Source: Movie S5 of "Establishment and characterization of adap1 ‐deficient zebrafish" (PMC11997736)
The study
The authors use CRISPR-Cas9 to make two zebrafish lines with frameshift mutations in adap1, a gene encoding an ArfGAP protein with two PH domains, and examine their morphology, neural gene expression, embryonic movement and adult behaviour.

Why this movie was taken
It is part of the tests of early motor behaviour; companion movies show a wild-type embryo and the second mutant line in the same test. Here a single homozygous adap1 uy70/uy70 embryo is filmed at 28 hours postfertilization. The uy70 allele is a 4 bp deletion predicted to remove both PH domains. The stimulus is a touch to the trunk with an eyelash. One panel, greyscale, no fluorescent marker described; stereomicroscope with a high-speed camera. Frame rate, time scale and scale bar are not given, and no clock is printed; many frames in the file are repeats (about 121 distinct of 1200). The genotype is known from the caption only, not from a label in the frames.

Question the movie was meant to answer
How, if at all, does a uy70/uy70 embryo respond to touch on the trunk?

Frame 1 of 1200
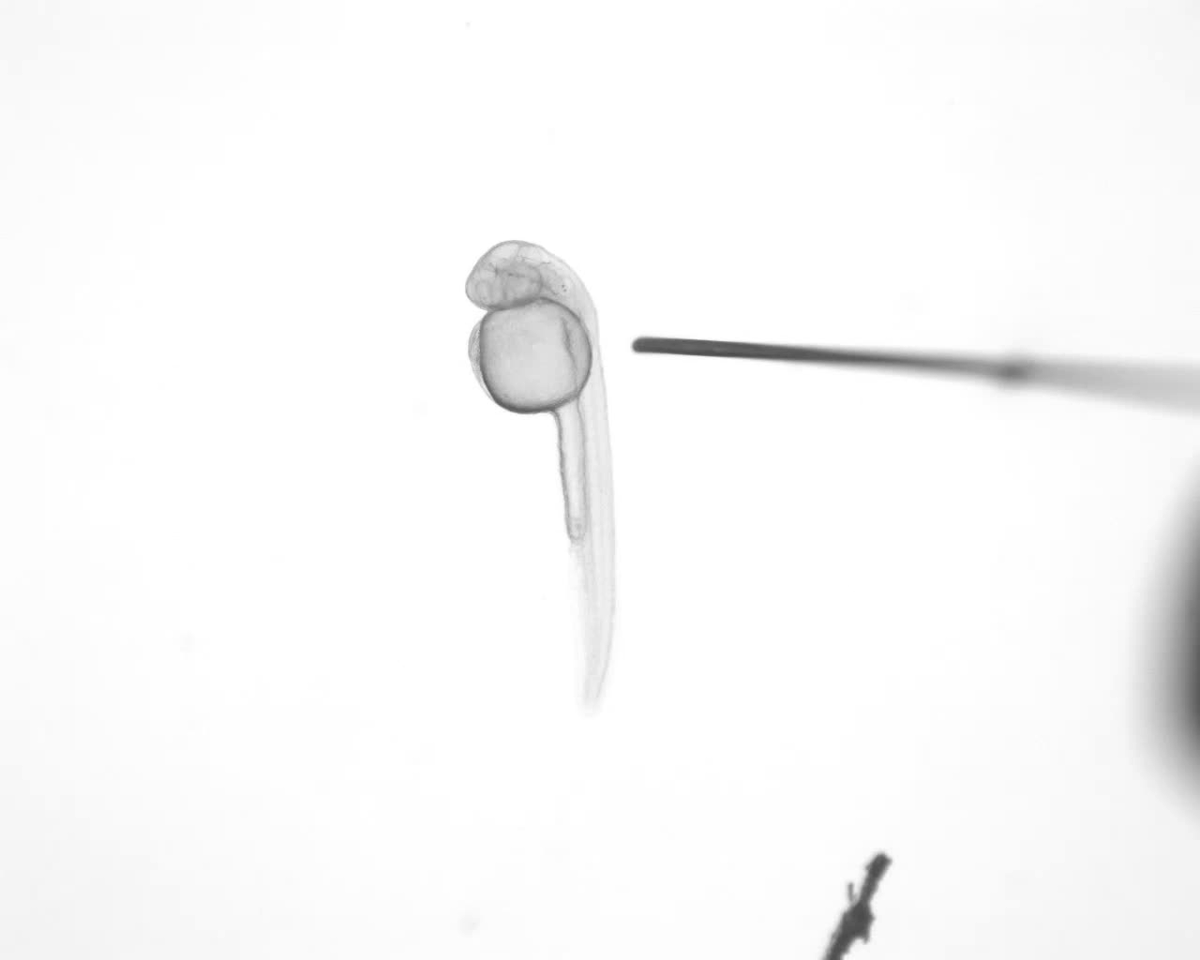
The embryo's touch-escape circuit is at rest, waiting to be tested. The 28-hour embryo lies on its side with the trunk and tail almost straight, head tucked over the round yolk and yolk extension running beneath the trunk. The eyelash points at the back beside the yolk, but a clear gap shows that it has not yet touched the skin.

In wild-type embryos of this age, Rohon-Beard neurons in the dorsal spinal cord spread sensory endings through the trunk skin. They excite spinal interneurons, and signals also reach hindbrain neurons such as the Mauthner cells. Motor neurons then contract the trunk muscle, usually bending the body fast and, from about 27 hours, adding alternating beats that make it swim. Spontaneous coiling is fading by now, so movement locked to contact is most likely evoked.

Adap1 is known elsewhere as an Arf6 GAP whose PH domains bind membrane phosphoinositides, linking it to membrane traffic and actin in neurons. The uy70 deletion should remove both PH domains, so the touch asks whether this circuit can form and work without them. The head, yolk and axis look grossly normal here, but a still posture says nothing yet about sensation or motor output.

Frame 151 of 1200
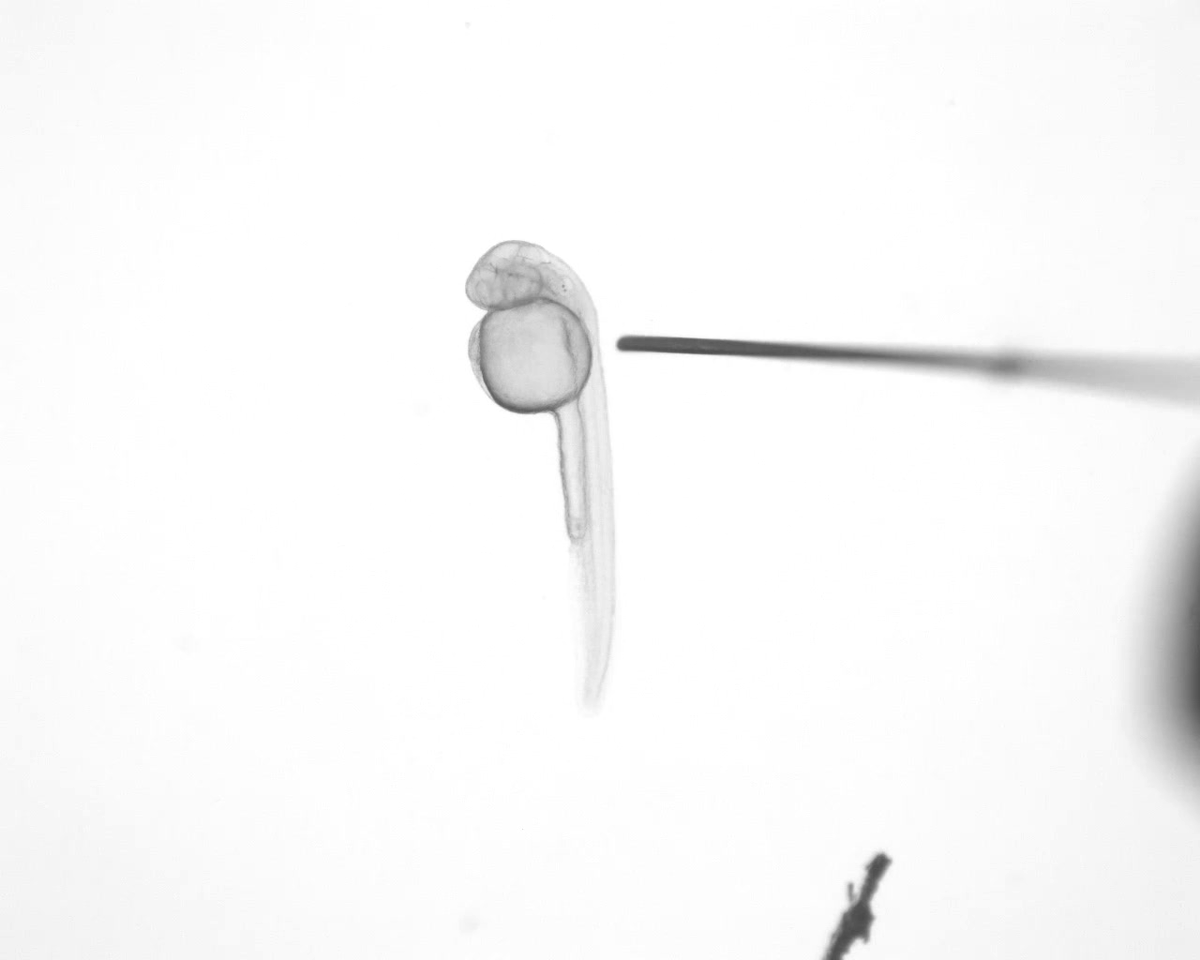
The touch circuit remains silent. The eyelash closes roughly half the gap to the skin of the back beside the yolk, yet the embryo's head, trunk and tail hold the same posture, and a narrow strip of water still separates tip and skin. This stillness is not a failure to respond, because the Rohon-Beard endings in the skin have probably not yet been deformed. Any water pushed ahead of the eyelash is evidently too weak to trigger movement. That is expected at 28 hours: in wild-type embryos the trunk lateral line, which later senses flow, is still being laid down by its migrating primordium.

The embryo also makes no spontaneous coil, which gives a quiet baseline and will make a bend at contact easier to attribute to touch. The baseline is probably brief, though, and with no time scale it cannot show whether coiling frequency differs in the mutant.

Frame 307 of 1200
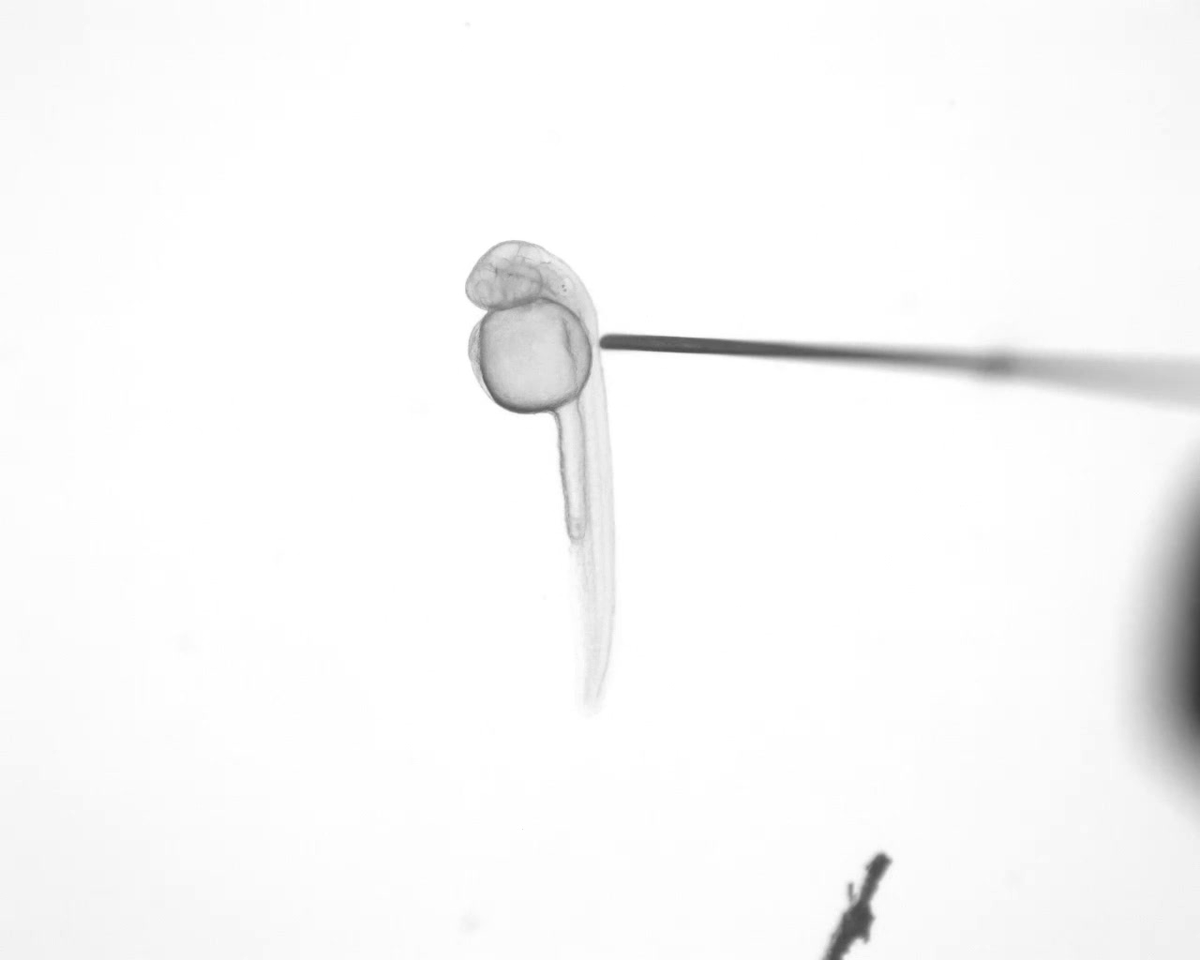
The embryo has still made no motor response, although the eyelash now reaches the edge of the skin over the anterior trunk beside the yolk. The tip closes the remaining strip of water by about frame 229 and then almost stops, while the head, trunk and tail keep their earlier posture. The skin shows no dent and the body is not pushed aside, so the tip may be only grazing the surface or lying slightly above or below it.

Rohon-Beard endings run among the epidermal cells and fire when the skin is deformed, so the force here is probably still below threshold. If contact has already been made, the sensory volley may be on its way through spinal cord and hindbrain before muscle shortens. The pause covers only a handful of distinct images, and without a frame rate it cannot be read as a long latency or as touch insensitivity in the mutant.

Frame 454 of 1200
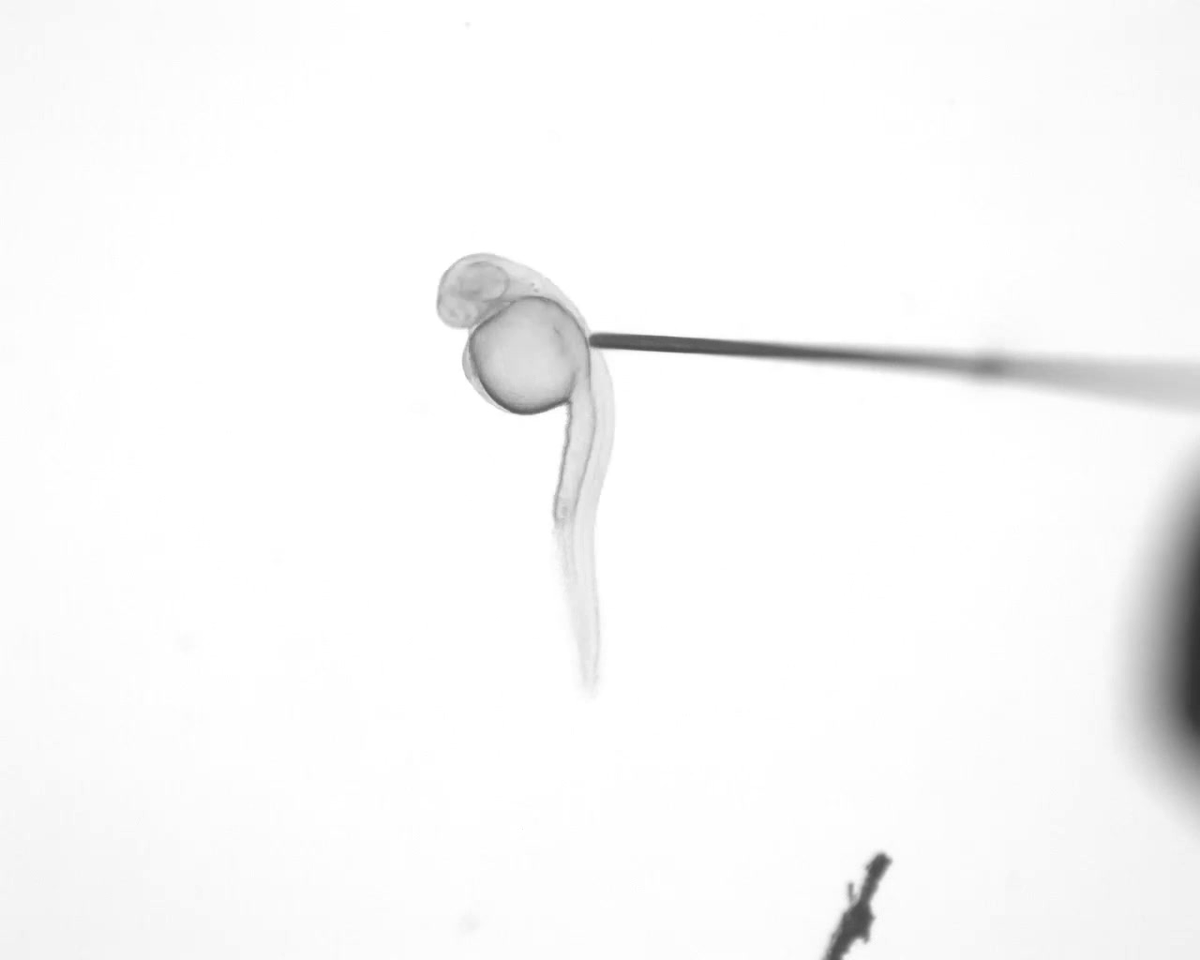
The uy70/uy70 embryo now responds to the touch: its trunk muscle has probably begun the first escape bend. The embryo stays still until about frame 405. By 429 the advancing eyelash nudges the head and yolk slightly, the first clear sign of force on the body. By 454 the head has swung away and rolled, showing the eye differently, while the trunk behind the yolk curves and the tail looks shorter. The push may start some of this, but the head moves further than the tip advances and the curve extends well behind the contact, so active contraction is the better explanation.

The embryo lies on its side, so a left-right bend would carry it partly out of the image plane, giving this roll and shortening. The earlier pause therefore fits a stimulus below threshold. Rohon-Beard input has probably reached motor neurons, so loss of the PH domains does not appear to abolish touch-evoked movement; whether swimming follows is still open.

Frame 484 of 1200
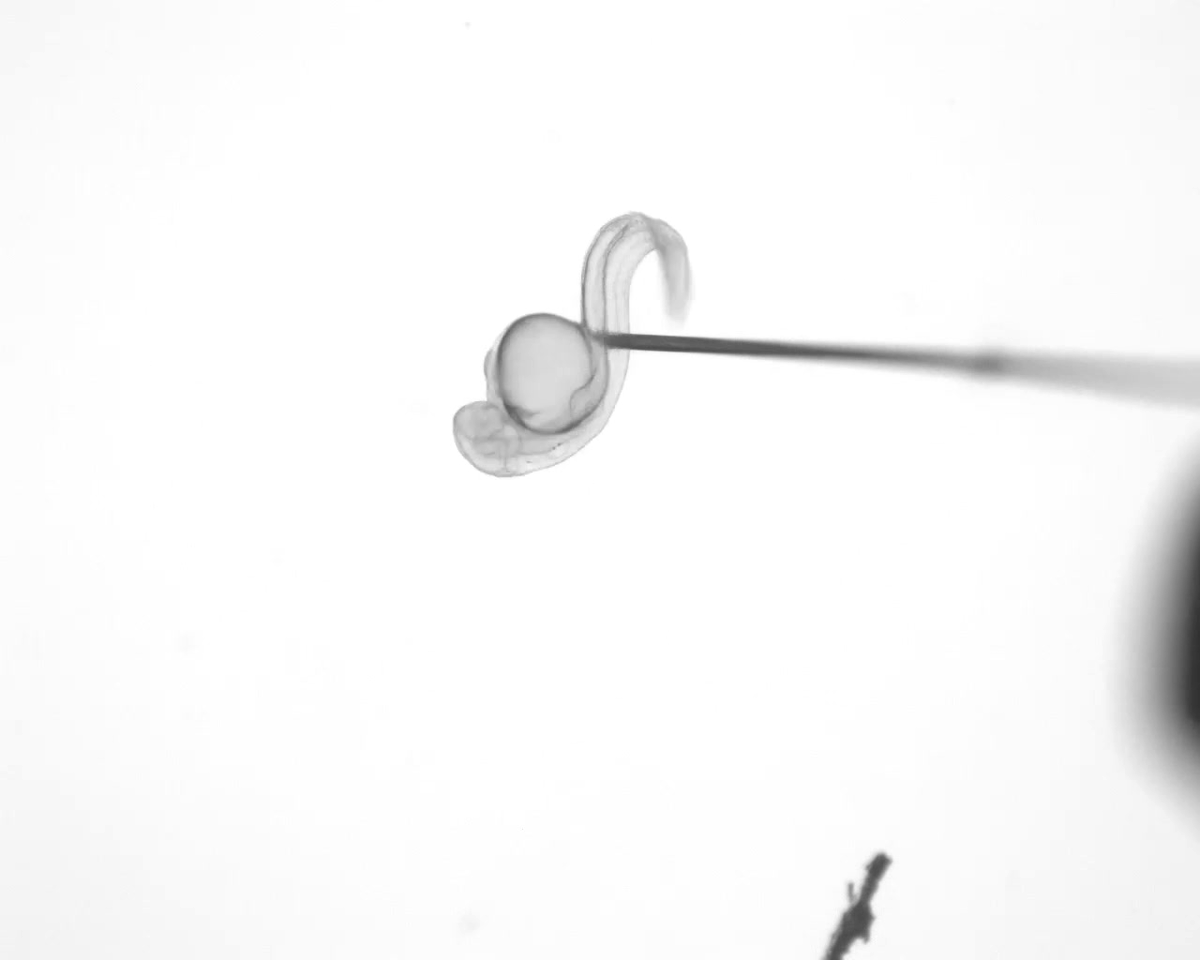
The mutant's touch circuit drives one full escape bend, which then starts to unwind from front to back. Just after 454 the head swings further round and the body rolls off its side as the trunk bends into a C. By about 465 the trunk folds behind the yolk until the tail tip lies beside the head, while the eyelash barely moves. A push cannot explain this, so the movement is now firmly active contraction. Motor neurons on one side have probably recruited muscle along most of the trunk while commissural inhibition kept the other side quiet.

The fold then opens: the trunk next to the yolk straightens first, so by 484 the bend remains only as a hook of the tail. The body looks S-shaped, but the tail still curves in the same sense as during the fold; the other half of the S is the normal flexure of the head around the yolk, now seen with the embryo rolled toward its opposite flank. This shows no bend to the other side, so contralateral muscle need not have acted. Anterior muscle has probably relaxed while the tail still contracts, although twist of the body makes muscle side hard to assign.

Loss of the predicted PH domains therefore does not prevent strong touch-evoked bending in this embryo. Swimming has not yet been seen, and normal speed cannot be judged.

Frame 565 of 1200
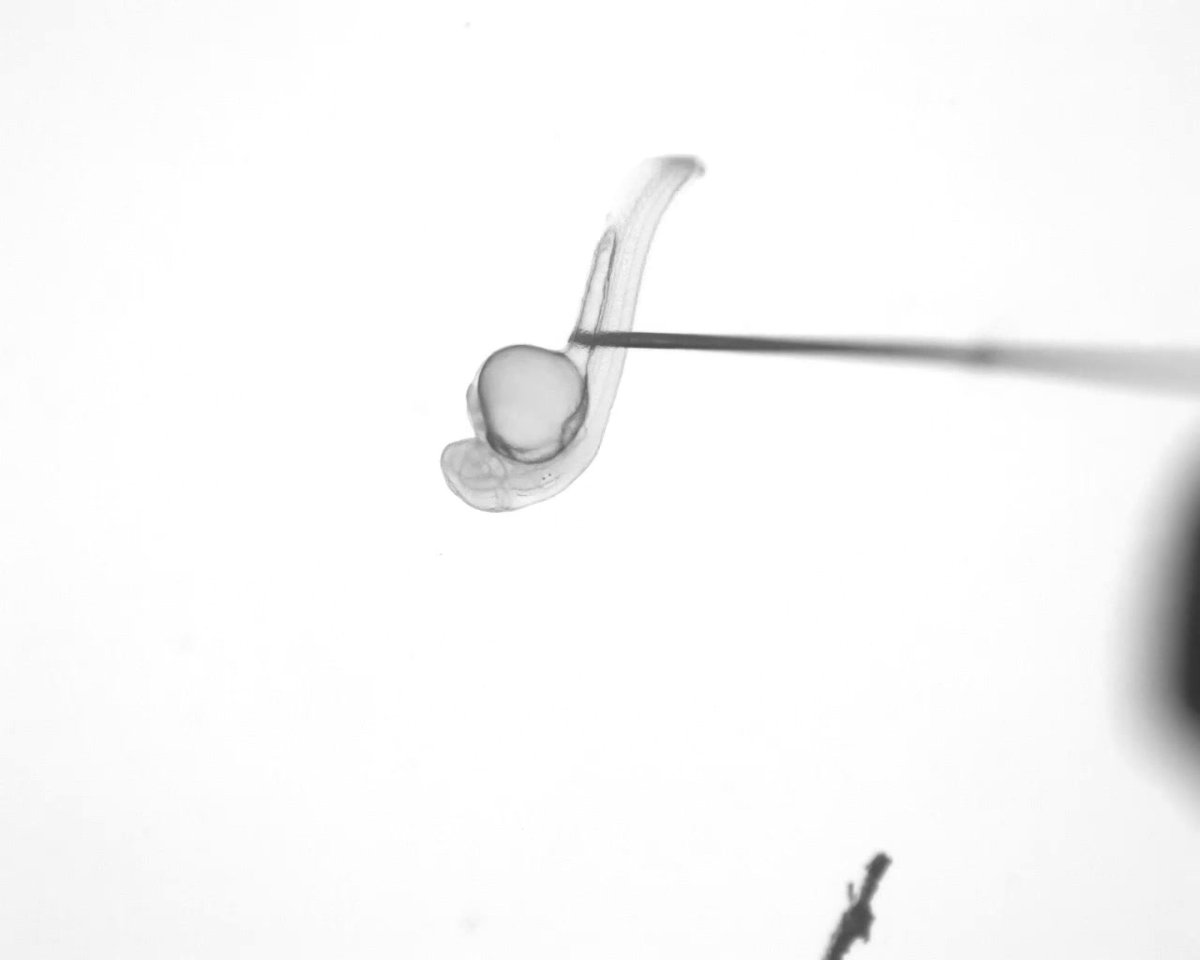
The escape bend is dying away: the mutant's trunk and tail muscles are probably relaxing, letting the body straighten. The hooked tail opens abruptly, from about 180 degrees of curvature at the start of the interval to about 90 by frame 505, then uncurls more slowly to a shallow curve by 565. The curve keeps the same sense throughout and never swings to the opposite side. This fast-then-slow opening fits falling motor drive, with the stiff notochord and stretched tissues springing back against the drag of the water. Opposing muscle could still assist the early part, but no bend of its own appears, so the alternation that makes a swim has not begun.

The yolk and head shift headward by only about 6% of body length, away from the opening tail, so this movement gives little thrust. The eyelash still crosses the trunk, above or below it, and may hinder travel or keep stimulating the skin. The tail tip stays blurred and foreshortened, so some sideways bending out of the focal plane may remain. A quick beat could fall between the few distinct images, so the absence of swimming here cannot be assigned to the mutation.

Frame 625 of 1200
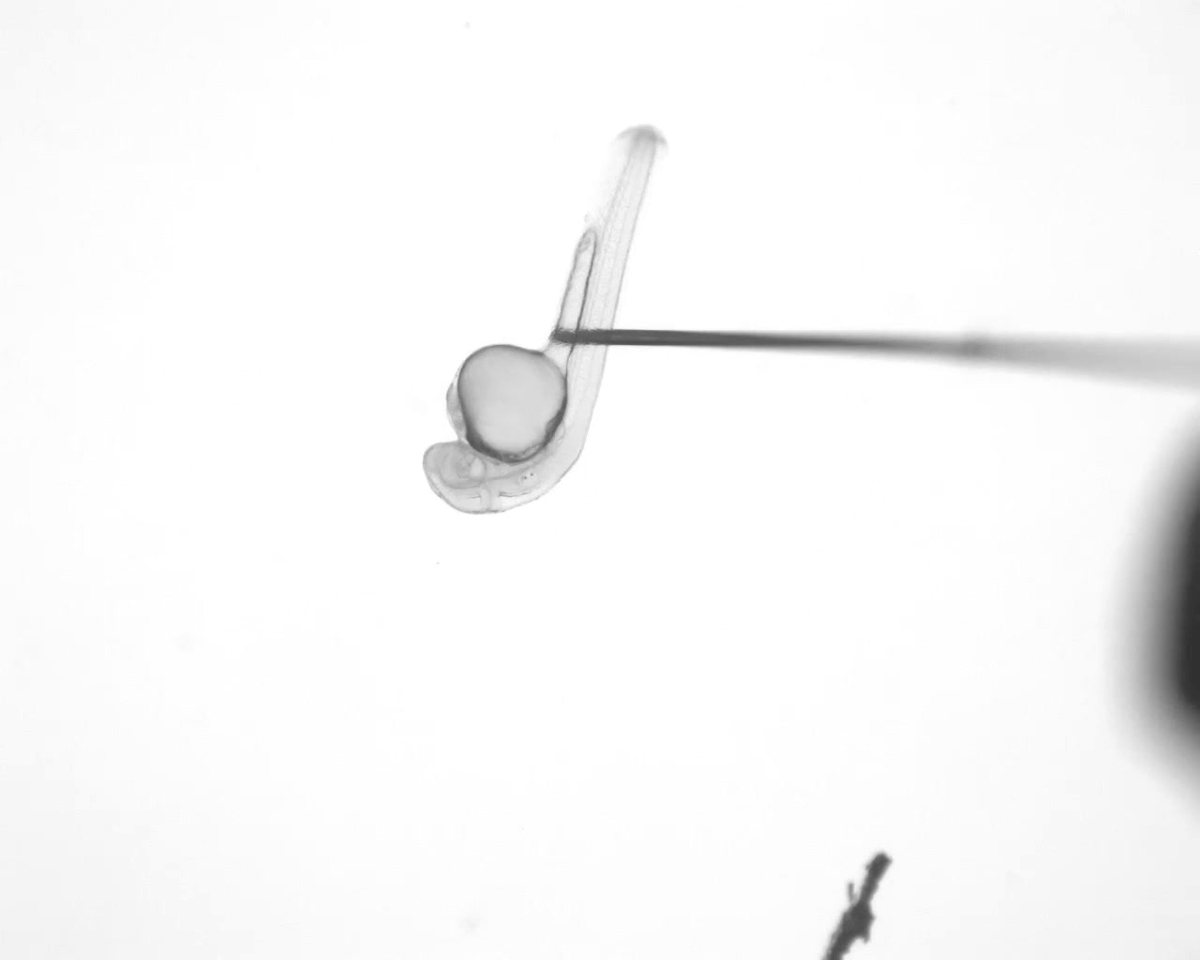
The mutant's trunk and tail muscles appear largely relaxed, and the body is settling back toward its resting, nearly straight shape. The tail's remaining curve opens a little in each successive image and never swings past the midline. Such slow opening without overshoot fits passive recoil of the notochord and stretched tissues, damped by water, better than a new contraction on the opposite side. The tail tip still looks blurred and foreshortened, so a slight bend out of the focal plane may persist.

The embryo's small displacement is probably passive too. Head, yolk and trunk shift ventrally by about as much as the eyelash, whose tip keeps its place at the junction of yolk and yolk extension, so the eyelash is probably carrying the body.

No second bend follows this continued contact. Steady, gentle pressure may not excite Rohon-Beard endings enough, or the circuit may be briefly refractory; one embryo cannot tie this quiet to loss of the PH domains.

